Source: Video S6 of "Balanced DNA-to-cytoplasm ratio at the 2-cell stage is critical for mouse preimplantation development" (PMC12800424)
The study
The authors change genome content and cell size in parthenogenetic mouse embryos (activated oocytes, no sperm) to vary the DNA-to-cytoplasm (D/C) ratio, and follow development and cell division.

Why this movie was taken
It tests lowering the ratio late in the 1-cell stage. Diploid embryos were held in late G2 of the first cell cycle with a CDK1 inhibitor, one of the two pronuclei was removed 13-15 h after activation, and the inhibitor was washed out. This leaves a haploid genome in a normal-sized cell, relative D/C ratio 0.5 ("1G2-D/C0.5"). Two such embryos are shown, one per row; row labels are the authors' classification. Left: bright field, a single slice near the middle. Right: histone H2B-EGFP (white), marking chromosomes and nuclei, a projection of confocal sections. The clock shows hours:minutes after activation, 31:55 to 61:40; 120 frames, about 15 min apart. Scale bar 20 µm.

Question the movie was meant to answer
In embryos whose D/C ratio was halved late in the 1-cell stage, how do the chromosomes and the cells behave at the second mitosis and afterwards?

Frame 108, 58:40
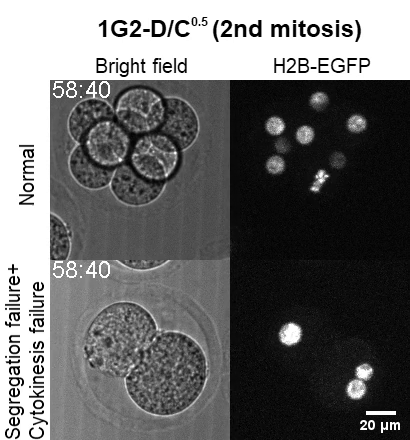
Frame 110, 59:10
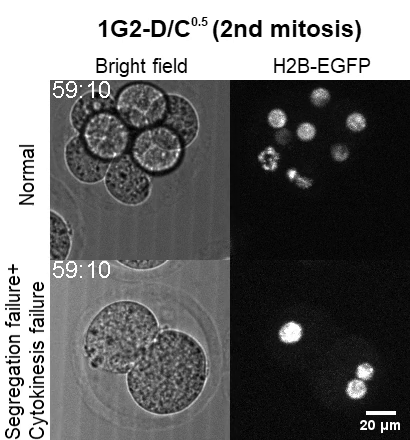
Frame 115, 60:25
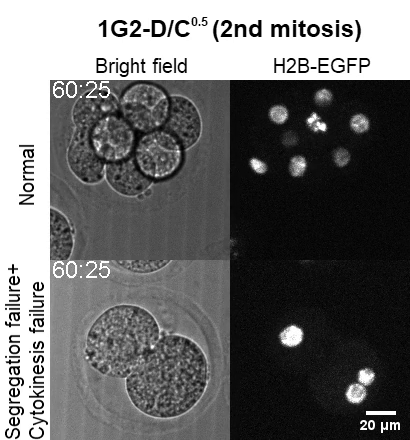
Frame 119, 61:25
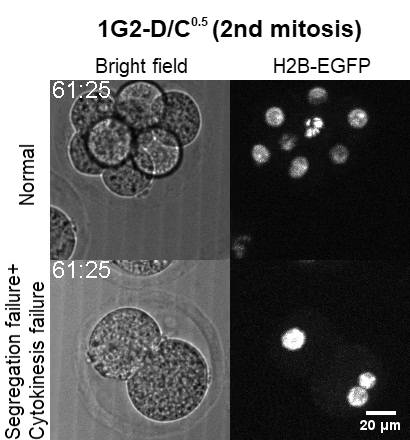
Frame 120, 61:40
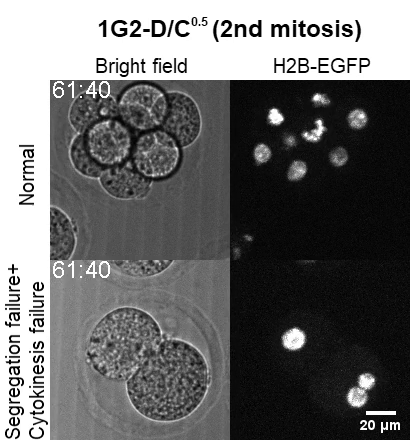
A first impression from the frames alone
Embryo labelled normal at the second mitosis later loses chromosome segregation in two blastomeres. Seen: one blastomere enters mitosis by about 58:25 and a second by 58:55. Each ends with one swollen, patchy nucleus (by 60:25 and 61:25), with no sister chromatin body and no completed furrow. A third is unseparated about 90 min after entry. The six filmed second- and third-round mitoses of this embryo (two, then four) all separated. Inference: the early manipulation, haploidy or imaging leaves a defect that escapes scoring at the second mitosis. Cleavage should have raised DNA per cytoplasm since then, so the absolute ratio alone explains this poorly. The ratio relative to a stage-matched diploid may still be halved.

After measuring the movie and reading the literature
"Normal" haploid embryo fails to split chromosomes later
In one mouse embryo that had lost half its genome at the one-cell stage, all six earlier filmed divisions separated their chromosomes, but the first two eight-cell-stage cells to finish a division attempt each ended with one visible nucleus instead of two.

What cannot be tested comes first. There are no z-stacks, no spindle marker, no second embryo of this treatment at this stage and no matched control. The event can be judged; its cause cannot.

The paper asks why mouse embryos with too little DNA for their cytoplasm fail. One pronucleus was removed just before the first cleavage. The upper embryo is labelled normal at its second mitosis, and that is right: both second-round and all four third-round divisions separate.

In the fourth round, 2 of 2 mitoses that finish on film leave one visible nucleus. The first cell condenses its chromosomes at 58:25. At 59:10 its chromatin is a bright clump joined to a fainter patch and the cell edge deforms, so separation may have begun and collapsed. It becomes one nucleus. The second condenses at 58:55, forms a ring, then a bar, then one nucleus. A third has not separated after about 90-105 min. Nuclei number eight before and after, and no dividing membrane appears.

The size check splits the two cells. The first nucleus keeps its mother's area (405 versus 401 pixels), while third-round daughters fall to about two thirds or less. The second is not distinguished: its area ratio of about 0.74 and signal ratio of about 0.9 are close to values from real daughters. For it, the evidence is the missing sister and furrow. I put true failure at about 93% for the first and 85% for the second.

The likeliest event is failed separation with failed cytokinesis. The authors saw monopolar-like spindles in haploid second mitoses, with chromosomes forming one nucleus. Here the spindle is inferred.

Only the timing is new. Figure 5F already shows blastomeres that passed the second mitosis failing at the third; the text reports the same for haploids and doubled diploids. I found no fourth-mitosis scoring. Ploidy doubling in human haploid parthenotes and mixed ploidy in pig 8-16-cell parthenotes are known.

The reader's doubt about the absolute ratio is reasonable, since halving late in the 2-cell stage is harmless, but an early legacy is only one account. Haploidy, long imaging and late decline fit too. A diploid and a Doubled-Tet embryo get through this round, unmatched. Against a general ratio effect, a diploid embryo with ratio 0.5 separated at least three such divisions.

Decisive test: follow embryos scored normal through round four beside sham diploids and ratio-restored haploids, with a spindle marker and full stacks.

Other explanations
1. Sister hidden in depth or outside the stack: about 7% for cell 1, about 15% for cell 2. Against: 11-21 sections at 4-8 µm, no new nucleus over the following 1-2 h, no dividing membrane. For: cell 2's size and signal do not exclude a daughter; some nuclei are dim at the volume's edge; bright field is one slice.
2. Phototoxicity or late culture decline: about 25%. For: about 30 h of 15-min imaging, failures cluster at the end, one-cell embryos are light-sensitive. Against: diploid and Doubled-Tet embryos pass this round, Doubled-Tet filmed to 77 h, but sessions are unmatched.
3. Haploidy itself or exposed recessive faults: about 30%, not separable here. For: Doubled-Dip separated at least three cells at this round; the authors say haploidy may limit development even at a restored ratio. Against: Doubled-Dip has the same class of failure at round three.
4. Enucleation or CDK1-inhibitor injury: about 10%. Sham controls reached blastocyst efficiently, though sham removes no nucleus.
Rivals 2-4 can act together and overlap the preferred cause.

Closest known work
Nearest: PMC12800424 (source, opened): same failure type and same delayed appearance, at the third mitosis (Fig. 5F). Left as new: one filmed embryo, 2 of 2 completed fourth-round mitoses.
PMC5484709 (passages opened): human haploid parthenotes double ploidy by failed cytokinesis or endomitosis, over 90% in the first cell cycle; its introduction cites 15-18% diploid cells in mouse haploid parthenotes at late morula. Same outcome class; species and timing differ.
PMC4028241 (passages opened): pig 8-16-cell parthenotes, 39/81 blastomeres haploid, 7/81 diploid, 34/81 aneuploid; similar stage, karyotypes only, no division filmed.
PMC11461072 (passages opened): haploid zebrafish larvae gain monopolar spindles as cells shrink and lose centrioles; late onset is similar, but mouse blastomeres lack centrioles, so the mechanism does not carry over directly.
PMC6811537, PMC10965688, PMC7618924: search openings only, not opened.

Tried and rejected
Integrated brightness as a test of DNA conservation: rejected; true second-round daughters reach about 0.85 of the mother, so cell 2's 0.9 means little. Area for cell 2: about 0.74 at a higher threshold and still growing, overlaps true daughters. S5 and S7 as fourth-round controls: they do not reach it. S1 Halved-Hap: film ends near its 8-cell stage. Doubled-Dip as proof of general ratio-0.5 failure at round four: came out against, at least three cells separated. An exhaustive Doubled-Tet count was not made because nuclei overlap and leave the crop.

